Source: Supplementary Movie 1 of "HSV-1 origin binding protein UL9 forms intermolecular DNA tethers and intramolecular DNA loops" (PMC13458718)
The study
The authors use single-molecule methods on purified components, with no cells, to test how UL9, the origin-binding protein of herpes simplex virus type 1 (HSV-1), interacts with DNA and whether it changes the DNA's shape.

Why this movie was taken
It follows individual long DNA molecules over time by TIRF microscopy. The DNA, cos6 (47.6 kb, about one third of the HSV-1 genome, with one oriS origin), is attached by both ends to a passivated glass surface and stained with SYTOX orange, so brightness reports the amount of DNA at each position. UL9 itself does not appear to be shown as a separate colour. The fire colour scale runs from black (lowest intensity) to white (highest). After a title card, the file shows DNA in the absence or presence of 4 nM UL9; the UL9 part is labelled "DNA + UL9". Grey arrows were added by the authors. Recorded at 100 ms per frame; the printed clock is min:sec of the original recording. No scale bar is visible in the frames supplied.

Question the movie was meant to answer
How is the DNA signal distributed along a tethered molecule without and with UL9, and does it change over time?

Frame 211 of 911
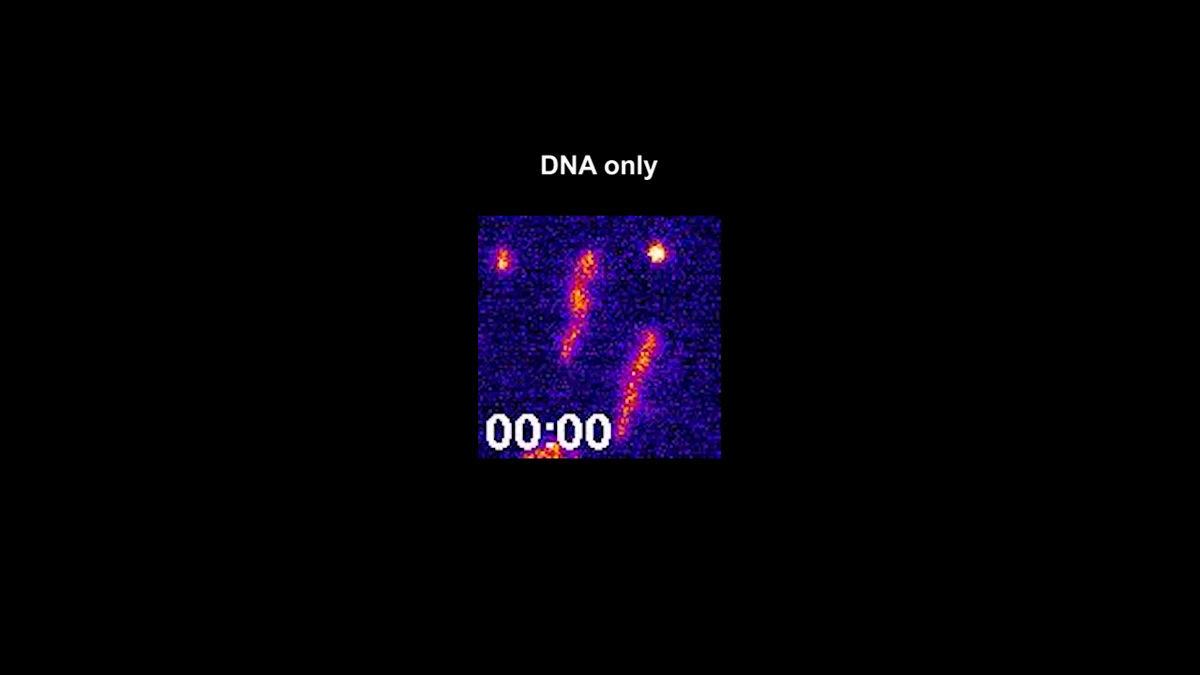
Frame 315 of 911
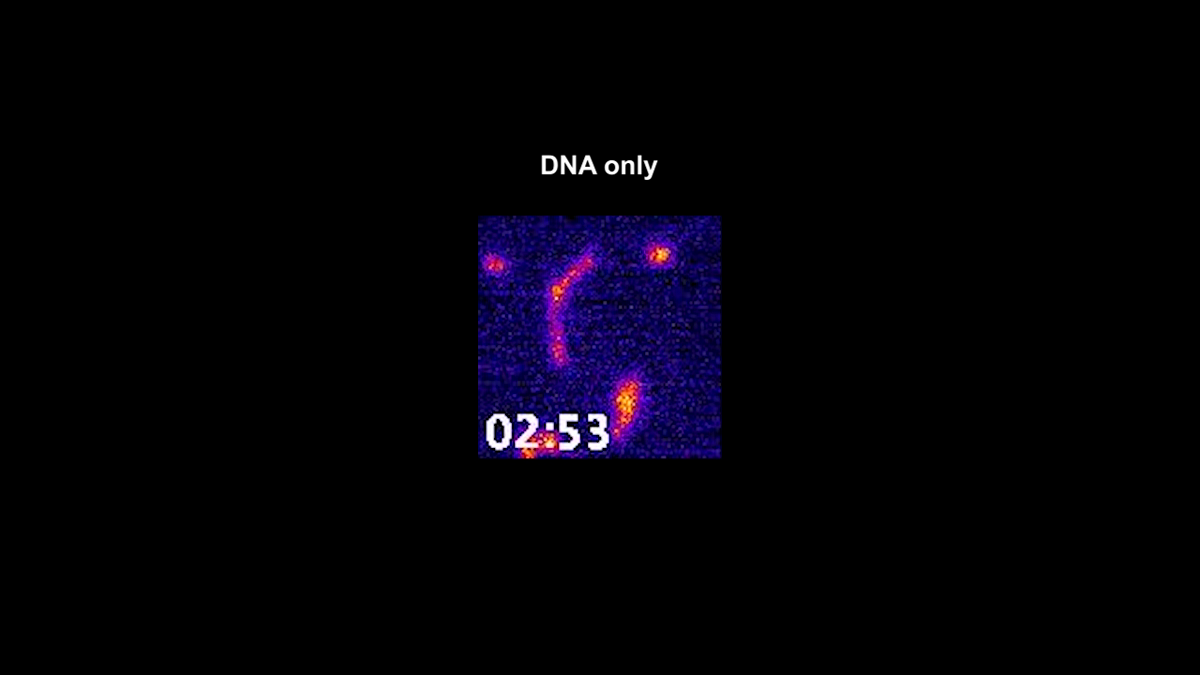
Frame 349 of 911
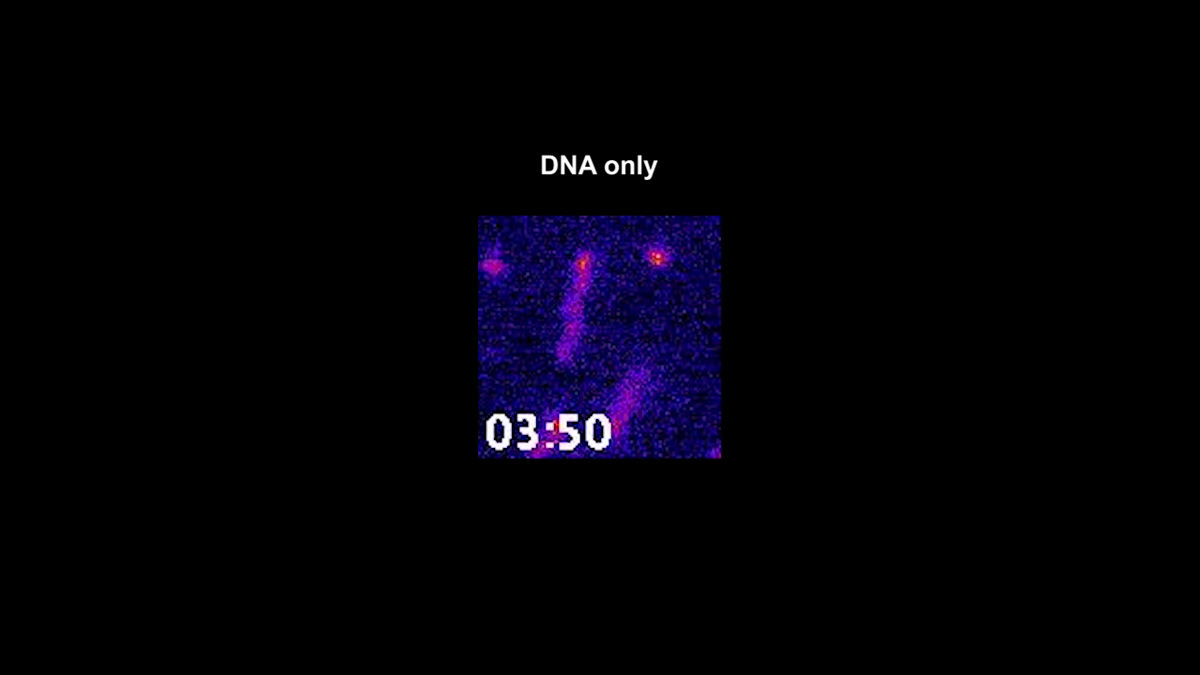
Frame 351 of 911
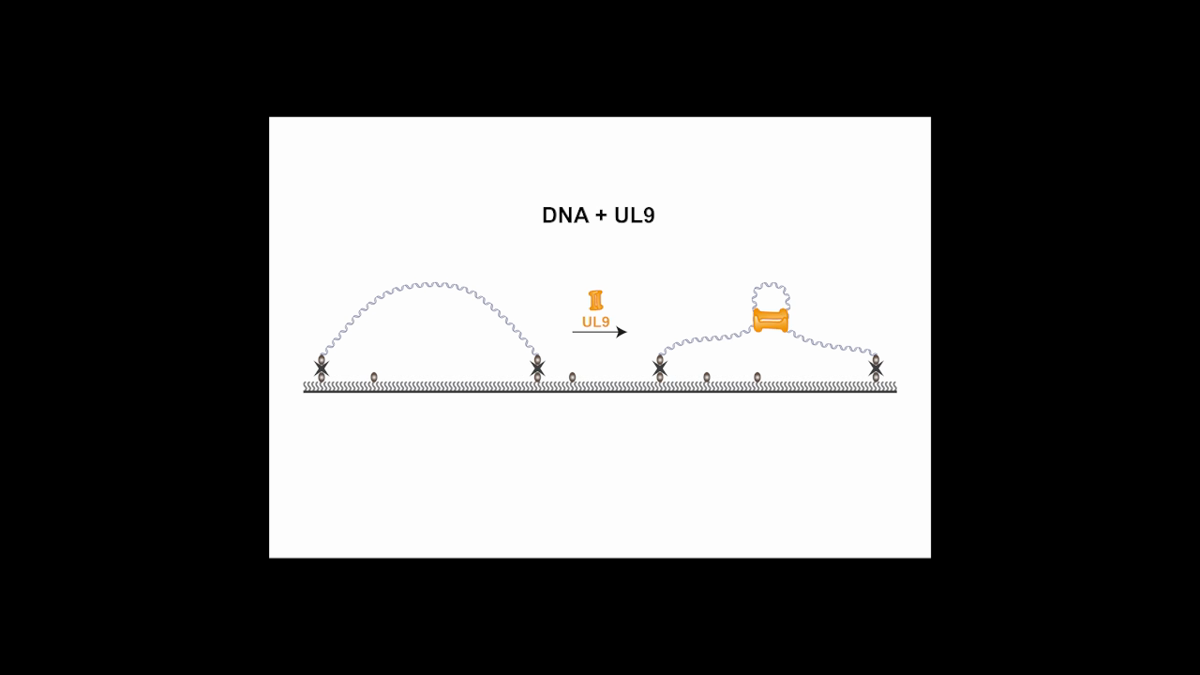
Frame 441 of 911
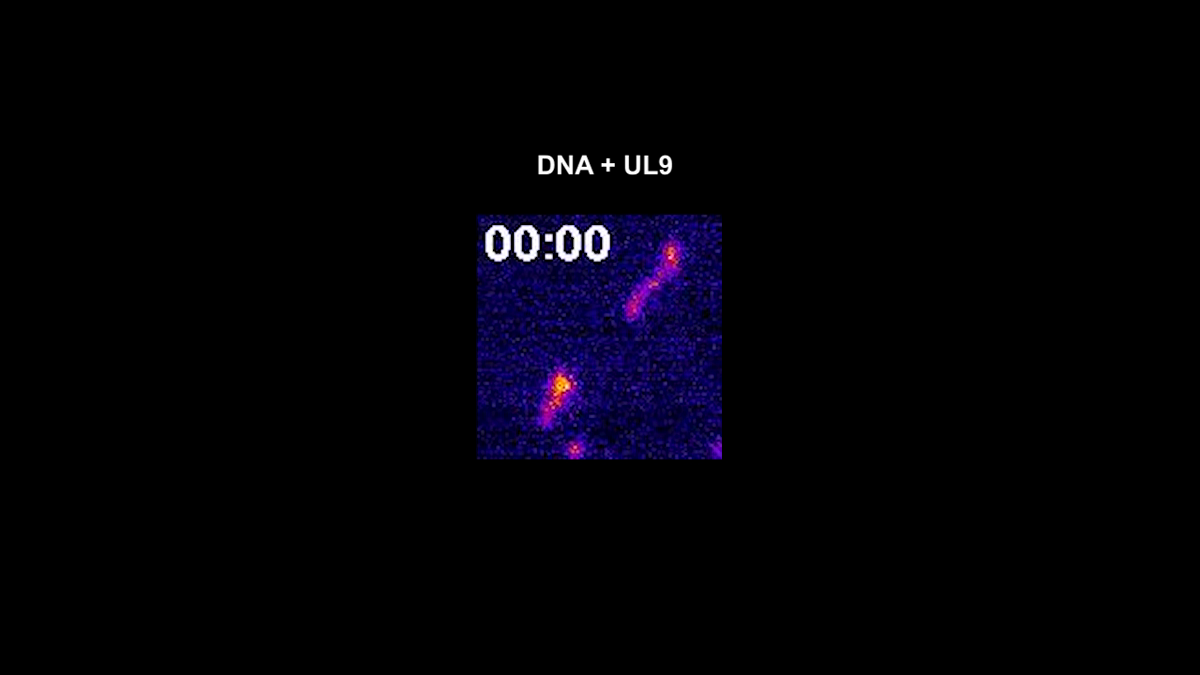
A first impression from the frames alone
Loose ends and slack favour the same side in both conditions, which suggests weak residual flow; the lasting focus lies against this bias. In the sampled stills, the loose bare DNA always lies on the upper side of its anchor (frames 211-349), often with a bright head at the free end and a thinner stalk (frames 313, 339). The loose lower DNA with UL9 does the same (frames 441-499), and the released upper DNA does so at first (frames 751-833). The doubly held DNAs, bare and with UL9, most often gather slack beside their upper anchors. A singly tethered polymer in still fluid should explore all sides, whereas weak flow pushes the free end and any slack downstream and gives a stalk-and-head shape. My inference is that slow drift of the solution explains the anchor-side excess that the notes left open. If so, the upper UL9 molecule's foci need little UL9, while the lower molecule's lasting focus near its upstream anchor becomes stronger evidence for a held contact.

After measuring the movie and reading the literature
Moving liquid probably biases DNA shape in movie
In this one movie two loose DNAs, one bare and one with a viral protein, nearly always point the same way, most likely (though flow itself was not measured) because liquid was moving past them, so a bright DNA end alone does not show protein action.

No test of flow itself was possible: there is no second movie, no flow-off or reversed recording, and no particle that could be tracked. The cause below is inferred from shape, in a few molecules chosen by the authors.

A long DNA held by one end in still liquid should swing to all sides. Here the tip of the loose bare DNA lies above its anchor in 68 of 70 frames, and that of the loose DNA with UL9 in 39 of 39. Mean directions are 80 and 78 degrees, R 0.98 and 0.94, far above an isotropic null; the control's left side is partly censored by the clock. Slack in doubly held DNA leans to the same end in bare DNA (60 of 70 frames) and in the lower UL9 DNA after capture (35 of 41), but only weakly in the upper UL9 DNA before its foci (18 of 28, p = 0.18). The stalk-and-head shape is occasional. The observation is thus partly confirmed: strong for loose ends, two clear cases of three for slack.

Liquid moving up the image explains this best (about 0.8). The Methods describe a syringe pump and slow flow of 2-5 ul/min after loading, without saying whether it ran during imaging, so deliberate flow and drift cannot be separated. Partial surface sticking remains a minor rival. Evidence against steady flow is the released DNA, whose tip falls below its anchor in 3 of 44 frames and later in 12 of 38; compaction or slower flow could each explain that.

The reader's two consequences fare differently. The lower UL9 DNA's lasting focus does oppose the bias: top-heavy frames drop from 35 of 41 to 4 of 61 and 1 of 82. That favours a held contact, in one molecule. The claim that the upper molecule's foci need little UL9 is not supported. Its excess grows from 18 of 28 to 95 of 109 frames. After release its median reach is 40 and then 31 px, against 71 and 72 px for the two loose DNAs by the same measure, a gap that survives three thresholds, while its total signal falls only about 15%, with some saturation. Something keeps it short; UL9 contacts are the simplest reading, but partial breakage or surface sticking is untested.

The paper calls bare DNA evenly distributed, and neither Fig 5 nor Supplementary Fig 5 reports the bias. Downstream stretching of tethered DNA in shear is well known; the nearest paper opened is PMC12377632. What remains is a caution about reading end-side brightness in this movie.

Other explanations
Deliberate slow perfusion rather than drift (a version of the best explanation, about half of its probability). For: syringe pump and 2-5 ul/min after immobilisation. Against: Methods do not say the pump ran during imaging.
Still fluid and chance: <0.01. Against: R 0.98 and 0.94 in frames that do not correlate.
Partial surface sticking or a second contact that keeps the loading direction: 0.12. For: only 2 loose DNAs, both in authors' crops. Against: wide swinging, large reach changes and distal blur.
Uneven light or focus: 0.02 for loose-end direction (geometric), 0.05 for slack. Against: the lower UL9 DNA becomes bottom-heavy later (4 of 61).
Extra DNA or dye stuck at the upper anchor of the bare doubly held DNA: 0.1 for that molecule. Against: its peak moves between frames (SD about 0.25 of the axis).
Choice of molecules by the authors' crops: 0.1 for any claim beyond these DNAs; untestable here.
UL9 as sole cause of the anchor-side excess: <0.05 for the bare DNA's excess by definition. For the upper UL9 DNA it cannot be dismissed: its excess is weak before foci (18 of 28) and clear after (95 of 109), so UL9 may well contribute there.

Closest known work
Nearest, opened: PMC12377632. Same: one-end-held DNA of similar length goes downstream in shear flow, with large fluctuations of extension; it cites earlier work for the 'cyclic dynamics'. Differs: imposed strong flow (193 per s), labelled end, no UL9, no doubly held DNA. Left as new: only that such a bias probably acts, unstated, in this UL9 movie, including its bare control.
PMC13398501 (opened by keyword): flow-stretch protocol; nothing on residual flow found.
PMC13458718 (source, opened): gives slow flow rates, not the bias.
PMC8280724 and PMC6403890: search results only, not opened.

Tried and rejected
Registration on fixed spots: the two control spots do not move together (correlation 0.12-0.14), so raw coordinates were used; lower anchors are stable to a few pixels.
First control run included the clock; redone without it.
Printed arrows made a false mid-profile peak on the upper UL9 DNA; redone on the arrow-free side, which weakened the early upper UL9 result to 18 of 28 and confirmed the others.
Particle tracking for flow: detections were mostly flickering DNA edges.
Sideways bow as a second flow test: small, arrow-affected, gives no clear support.
Pixel size from image periodicity (about 2.2 px) does not fix the micrometre scale.
My earlier statement that 3 of 3 doubly held DNAs show the bias before foci was too wide and is withdrawn.
Bare field dims by about half: alters brightness, not direction; top/bottom shares stay 0.398/0.247 to 0.385/0.269.

